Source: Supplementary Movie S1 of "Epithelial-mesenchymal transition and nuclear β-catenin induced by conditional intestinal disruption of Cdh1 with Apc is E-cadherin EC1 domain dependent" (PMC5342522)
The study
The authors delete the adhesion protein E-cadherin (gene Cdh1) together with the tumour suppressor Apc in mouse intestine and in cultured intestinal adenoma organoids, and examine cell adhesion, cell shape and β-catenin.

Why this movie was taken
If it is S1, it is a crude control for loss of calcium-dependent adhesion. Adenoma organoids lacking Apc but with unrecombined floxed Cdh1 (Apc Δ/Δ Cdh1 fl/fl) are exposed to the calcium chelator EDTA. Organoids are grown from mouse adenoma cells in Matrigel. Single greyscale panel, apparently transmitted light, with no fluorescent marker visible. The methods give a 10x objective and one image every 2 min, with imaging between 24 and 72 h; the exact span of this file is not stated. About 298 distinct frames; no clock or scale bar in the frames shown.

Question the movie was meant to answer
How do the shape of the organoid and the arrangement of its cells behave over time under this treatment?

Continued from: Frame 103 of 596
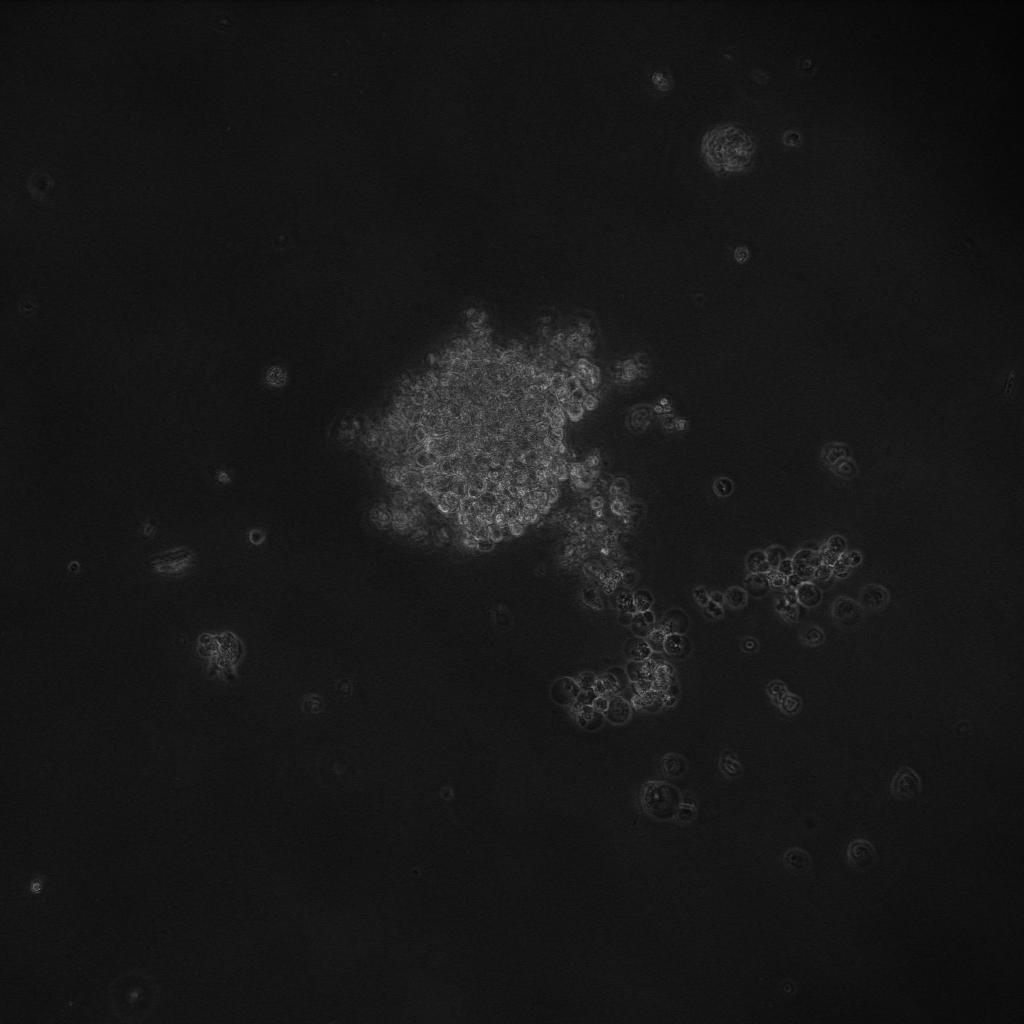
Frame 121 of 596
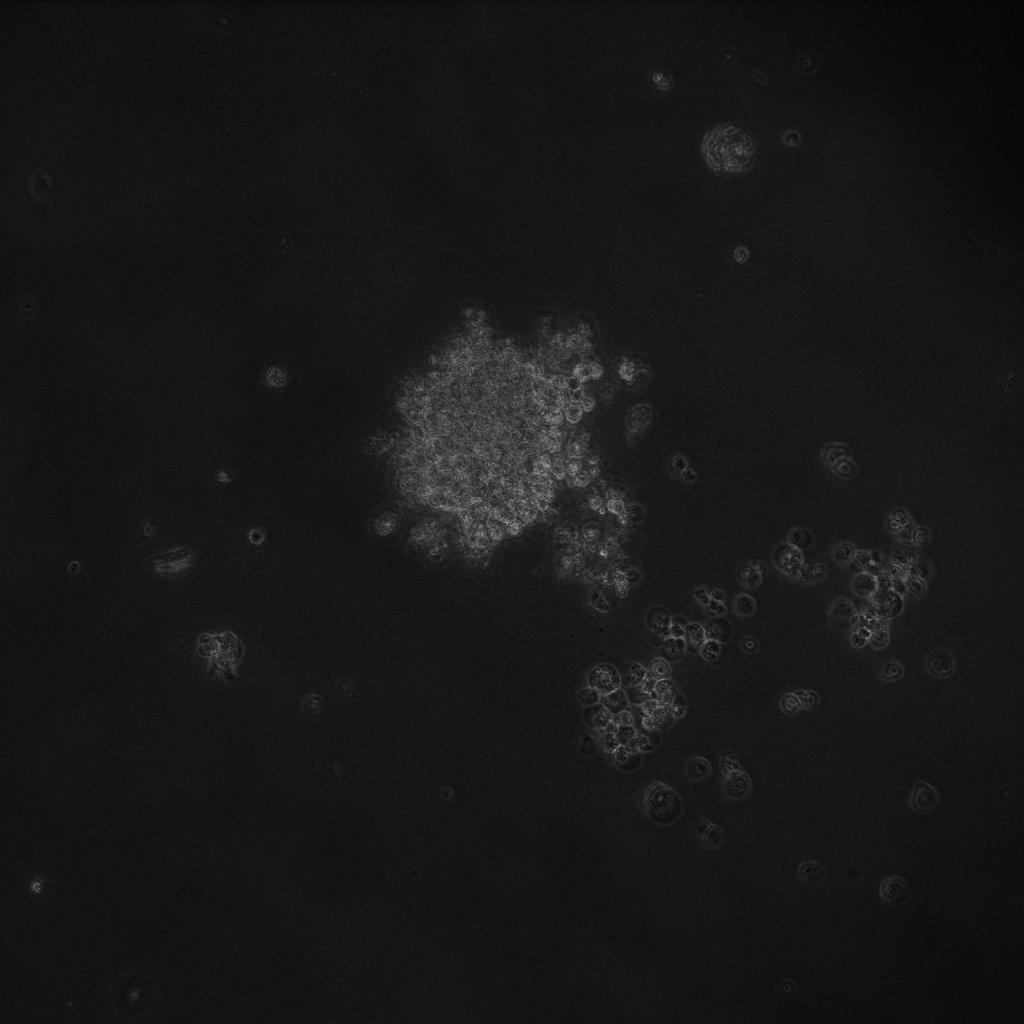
The adenoma mass keeps fragmenting, but many cells leave as linked groups, so calcium loss, if that is the cause, has not cut every bond. The drifting cluster turns from lying lengthwise to nearly upright while its cells mostly hold together, and a smaller group follows the same course from beside the core. Distant clusters stay fixed, which again favours passive transport over crawling.

In the settled group, one limb swings about its attached end, as a loose hinge would. A clump from near the stalked group then falls onto it within minutes, making it broader and denser. Its cells keep rounded outlines, so this is probably piling up rather than renewed adhesion. The short chain beside it separates, and a gap opens toward the stalked group, which itself thins but stays beside the core.

The core loses more of its skirt and rounds up. Cell outlines along its lower edge fade, but a change of focal level could cause that, so it does not show tighter contacts.

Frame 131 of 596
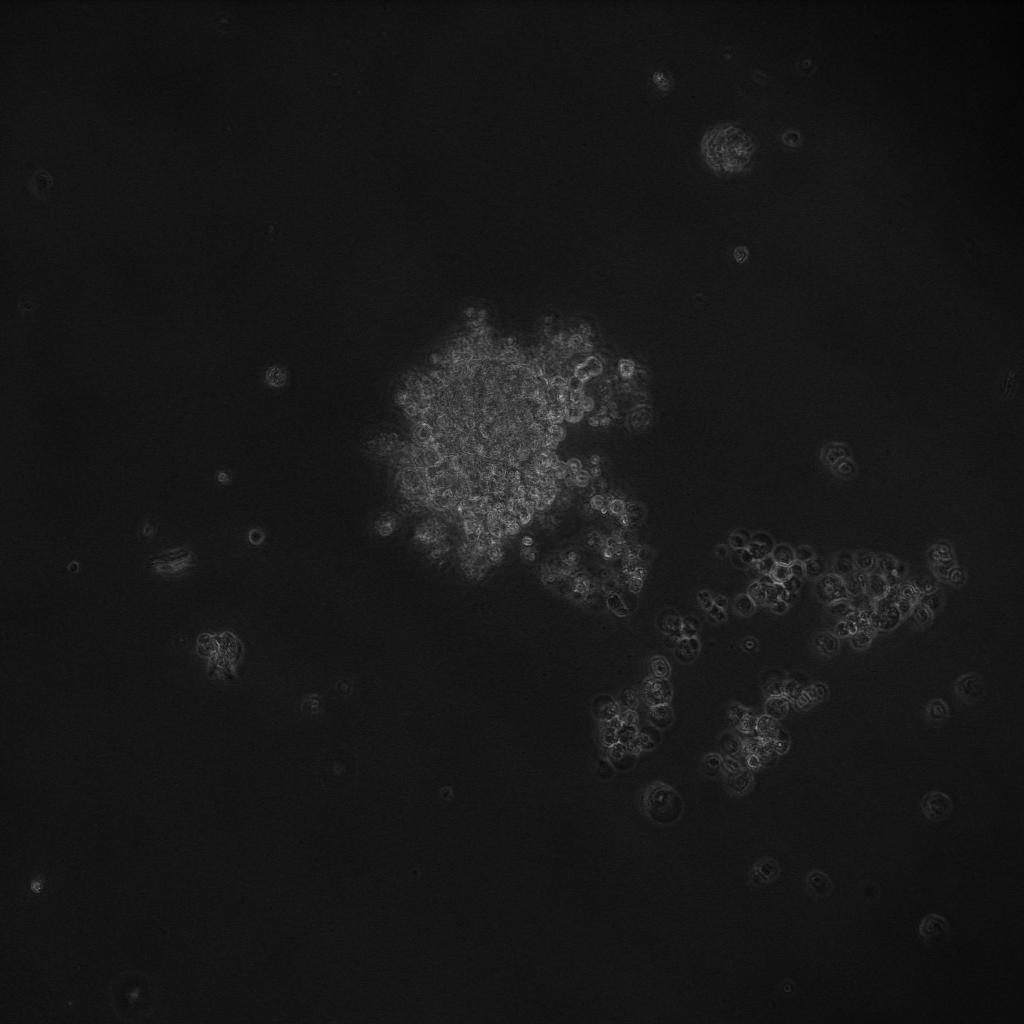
The adenoma tissue loses another block from its flank, so bond failure is now cutting into the core rather than only stripping its loose skirt. A gap opens in the flank above the stalked group, separating a strip of rounded cells, which leaves within a few frames as a linked cluster and drifts toward the larger mass that left earlier. A deep notch remains. Contacts inside the cluster again outlast those to the core, which fits uneven cadherin failure under cortical tension; dying tissue shedding cells would look similar.

The settled group splits within minutes. The part that slides away belongs to the older group and stops among free cells, while the clump that fell on last stays with the rest. New contacts therefore held at least as well as some old ones, so simple piling up is not the whole story; some sticking or weak re-adhesion is possible, although the cells stay rounded. Half of the nearby chain follows and lodges beside the part that left.

The formerly drifting cluster has nearly stopped and broadens as smaller groups reach it, as expected of passive cells collecting on a surface. The stalked group spreads but stays beside the core, while distant cells remain fixed.

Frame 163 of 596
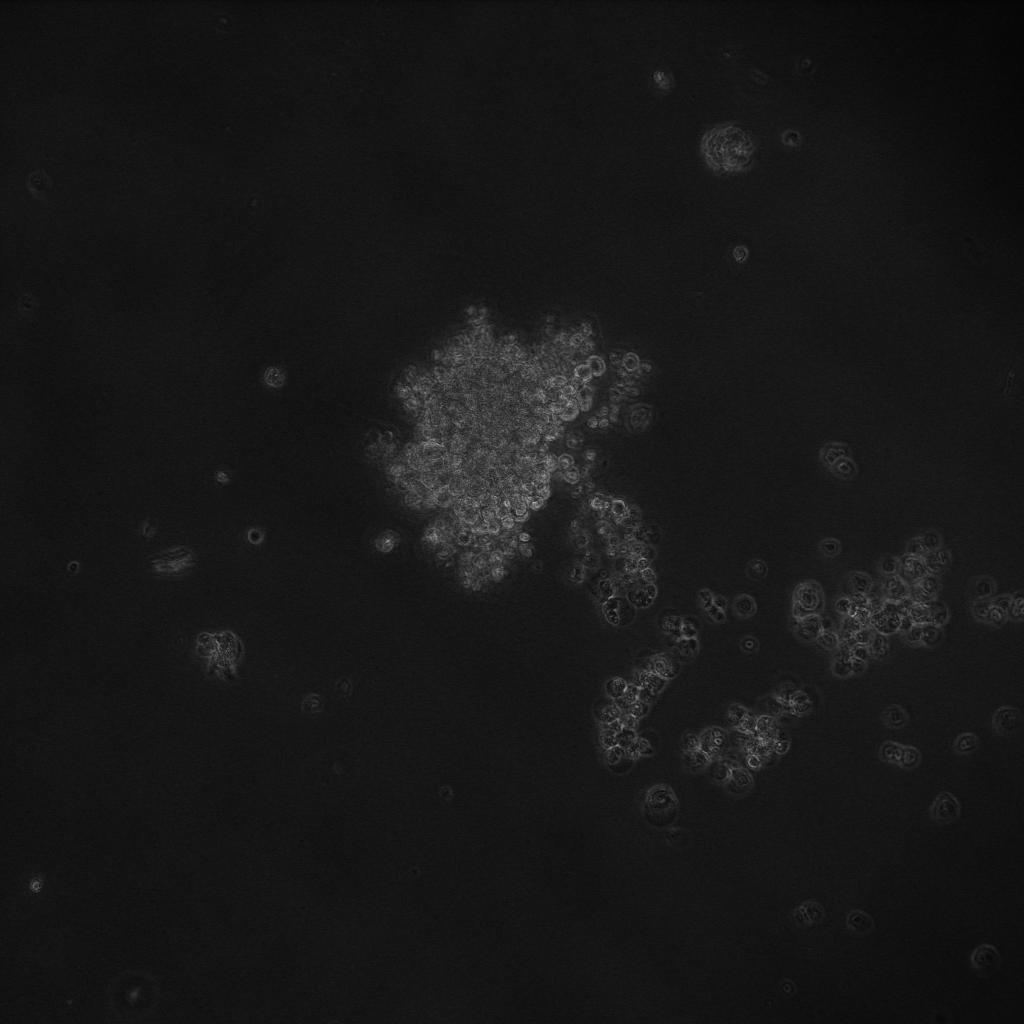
Fragmentation is slowing at the core but continues in the stalked group, whose contacts are now failing from within. The spread part of that group thins, opens, and is lost early in the interval. Soon afterwards the settled cells beyond it gain a new limb, so they probably caught the falling piece. What remains is a narrow column of rounded cells, joined near the core by only a few cells, with a clear gap beside it. The spreading I noted last time was therefore probably the start of detachment.

The cluster cut from the flank reaches the larger drifting mass within minutes, and a smaller group follows. Together they keep creeping outward while cells leave the far side, so they collect without binding firmly. Single cells take the same course past fixed neighbours, again suggesting passive transport.

The core barely shrinks, although its outline becomes more lobed. Its cells may retain stronger contacts or be less exposed to chelator; calcium-independent desmosomal adhesion is another possibility.

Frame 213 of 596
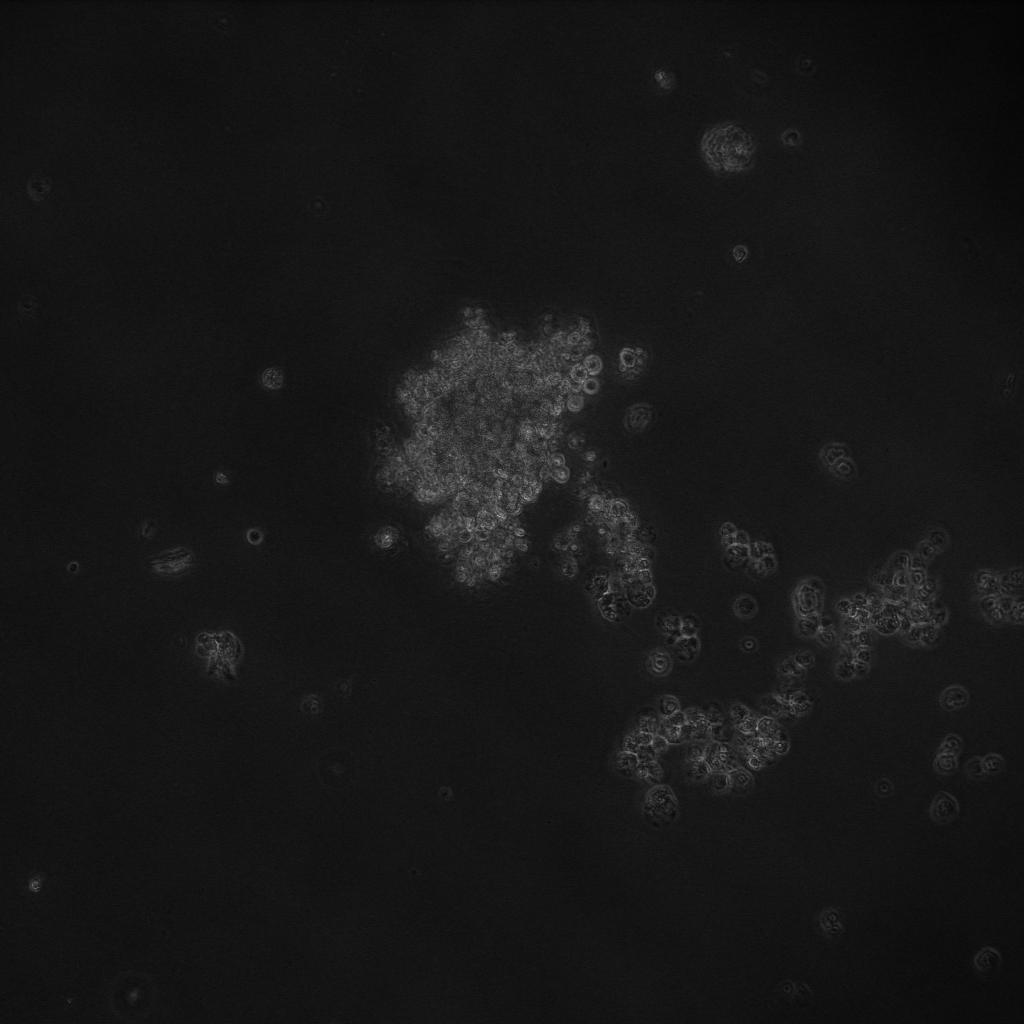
The core is now shedding only small groups, so most of its remaining cells probably sit behind contacts that outlast those at the margin. Its size barely changes, but a notch at the base of the lower lobe deepens, marking a possible next plane of separation. The loose strip beside the upper flank breaks up: a compact trio and another small body stay, while a linked chain leaves late and drifts past them, still joined. Contacts within the chain again outlast those to its neighbours. The narrow column near the core holds too, although the blurred cells beside it thin to a small clump.

Among the settled cells, one limb leaves a single cell behind, then topples within minutes onto the neighbouring pile, closing the gap as an arch. Its speed and hinge-like movement suggest collapse rather than crawling or renewed adhesion; the cells stay rounded, with no flattened borders or smooth outline. The larger drifted mass is nearly still, though its outer cells rearrange. Partial calcium loss still fits, but so does gradual cell death.

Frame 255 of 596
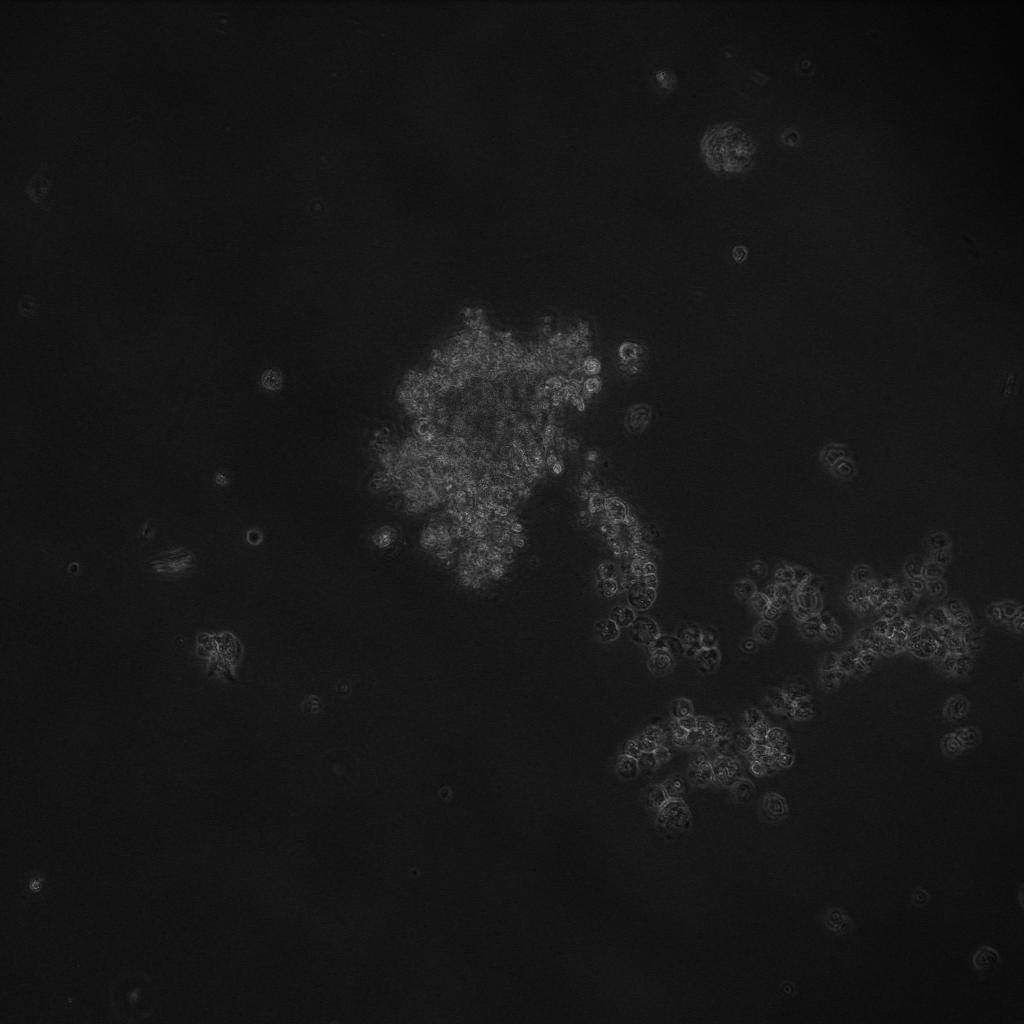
The detached cells collect and then fall apart again, showing that touching does not restore firm adhesion. The drifting chain turns and lodges against the larger mass within minutes. A blurred cluster then appears beside the core's upper flank, and the mass gains cells soon after, probably that same cluster.

Late in the interval, after little change, a gap splits the mass in two. The settled group's arch breaks into several clumps, and rounded cells slip from the narrow column's lower end to form a loose string with the quartet below. Several separate groups shifting together within minutes suggests a shared disturbance, such as fluid movement or a jolt, acting on weak contacts rather than crawling. Distant clusters stay fixed, probably because gel still holds them.

The core keeps its size and notch while its flank loses rounded cells, so its contacts still hold better. Calcium loss fits, but dying cells would also fail to re-adhere.

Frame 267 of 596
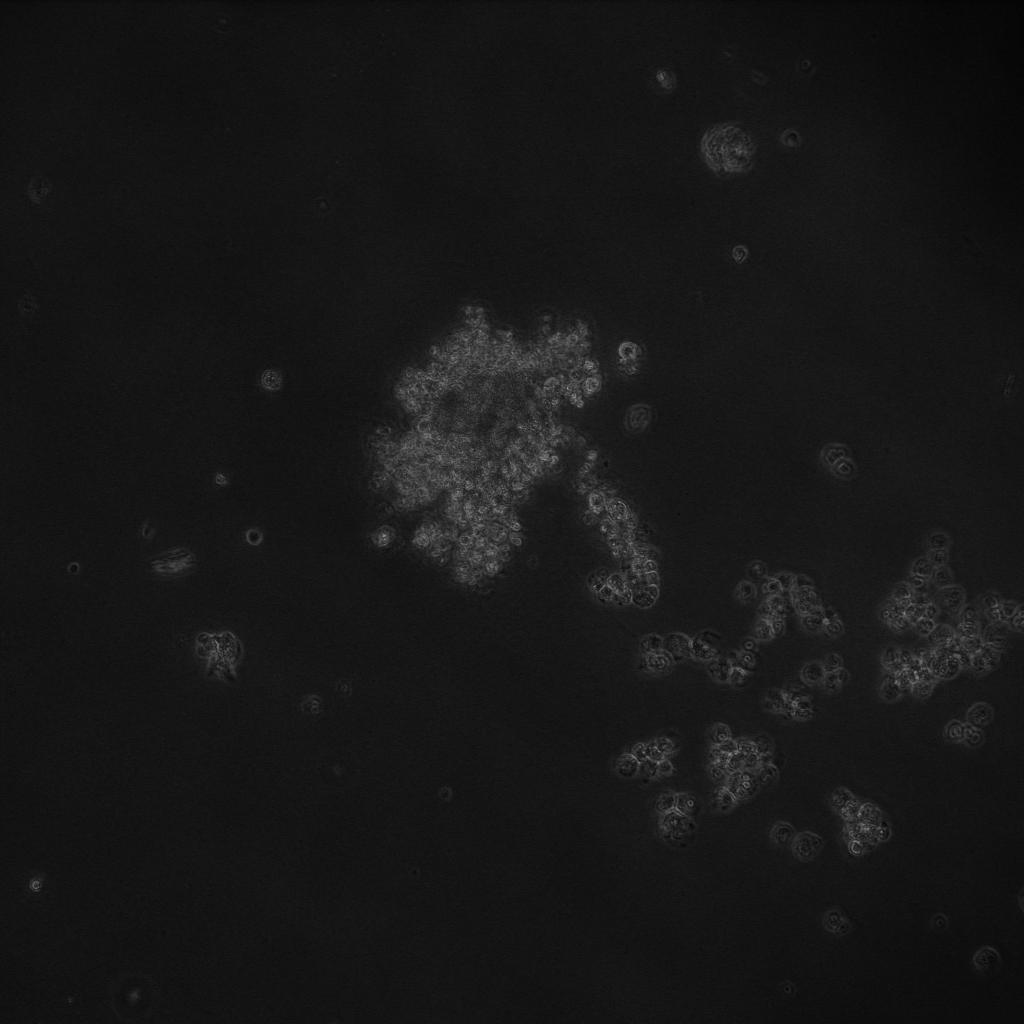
The detached cells are separating into smaller groups that still hold together, so the weak links between clumps fail while bonds inside many of them survive. At the stated rate this takes about 24 minutes. In the settled pile, one clump slides outward as a unit early on and then slows, while its former neighbours draw apart into compact islands. The larger drifted mass moves farther out as its split widens and leaves a few cells behind. The string below the narrow column drifts away with the quartet as one chain and stretches toward the neighbouring arched group.

Groups keep moving the same way over several frames while distant clusters stay fixed, so sustained sinking or flow fits better than the single jolt I suggested.

A small body leaves the core's side and cells soon jut from the column's foot, probably the same ones lodging there. The core otherwise keeps its size. Its edge cells look more distinctly rounded, which fits loosening contacts, but a focus shift could do this too. Calcium loss and cell death remain unseparated.

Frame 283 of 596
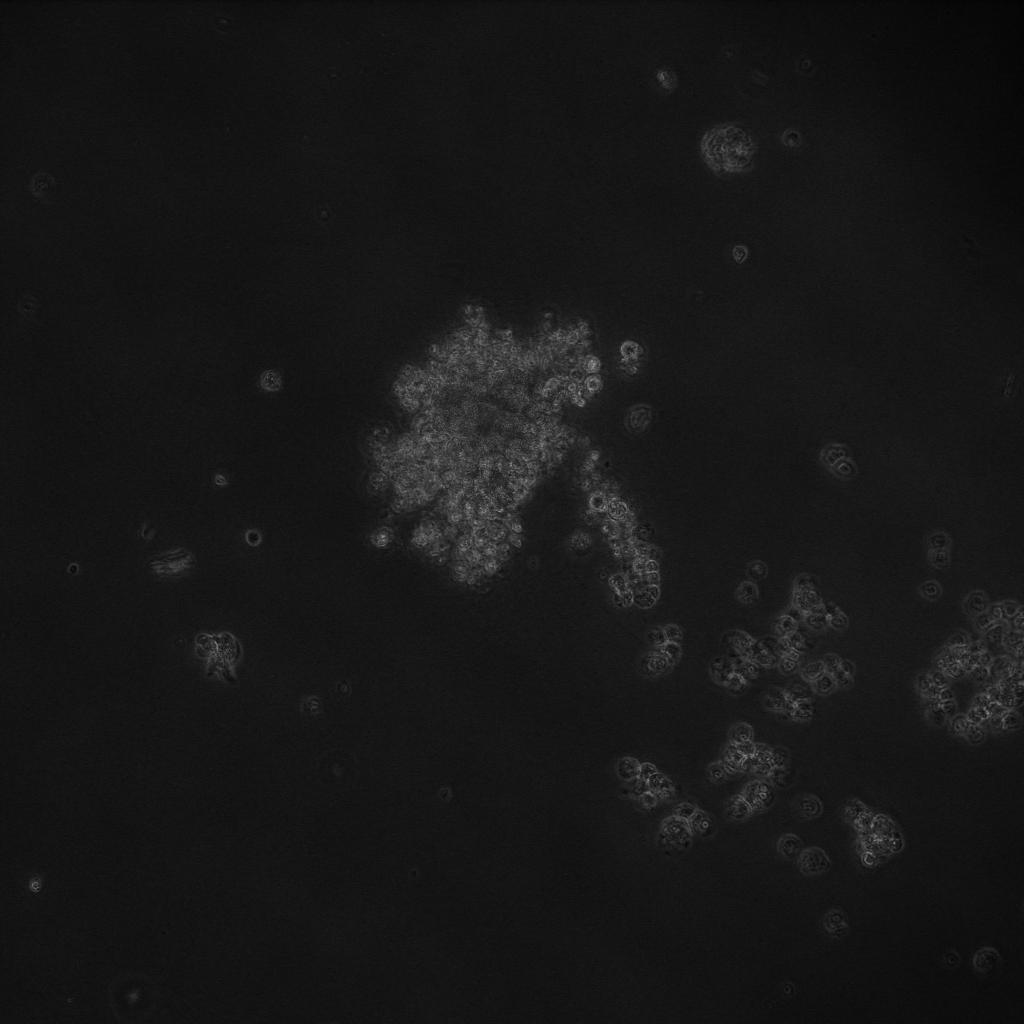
The detached cells keep exchanging partners without forming stable tissue, so their bonds are strong enough to carry small groups but too weak to fix their arrangement. Over about 32 minutes at the stated rate, the chain below the column snaps early. The end made of cells shed from the column stays behind and catches more cells dropped from its foot, while the rest, including the former quartet, bunches into a clump. That clump later meets the arched group as the arch's near limb swings down to it. A settled clump opens into a C and loses a cell.

The larger drifted mass moves farther out, leaving single cells and a pair behind while a nearby trio joins its lower edge. Its split, which I described as widening, is now bridged into a ring; the cells stay beaded without a smooth inner wall, so this is a gap between clumps rather than a lumen.

A blurred body leaves the core's flank toward the column, but the core's size holds. Shared outward drift past fixed cells still favours passive transport; calcium loss and cell death remain unseparated.

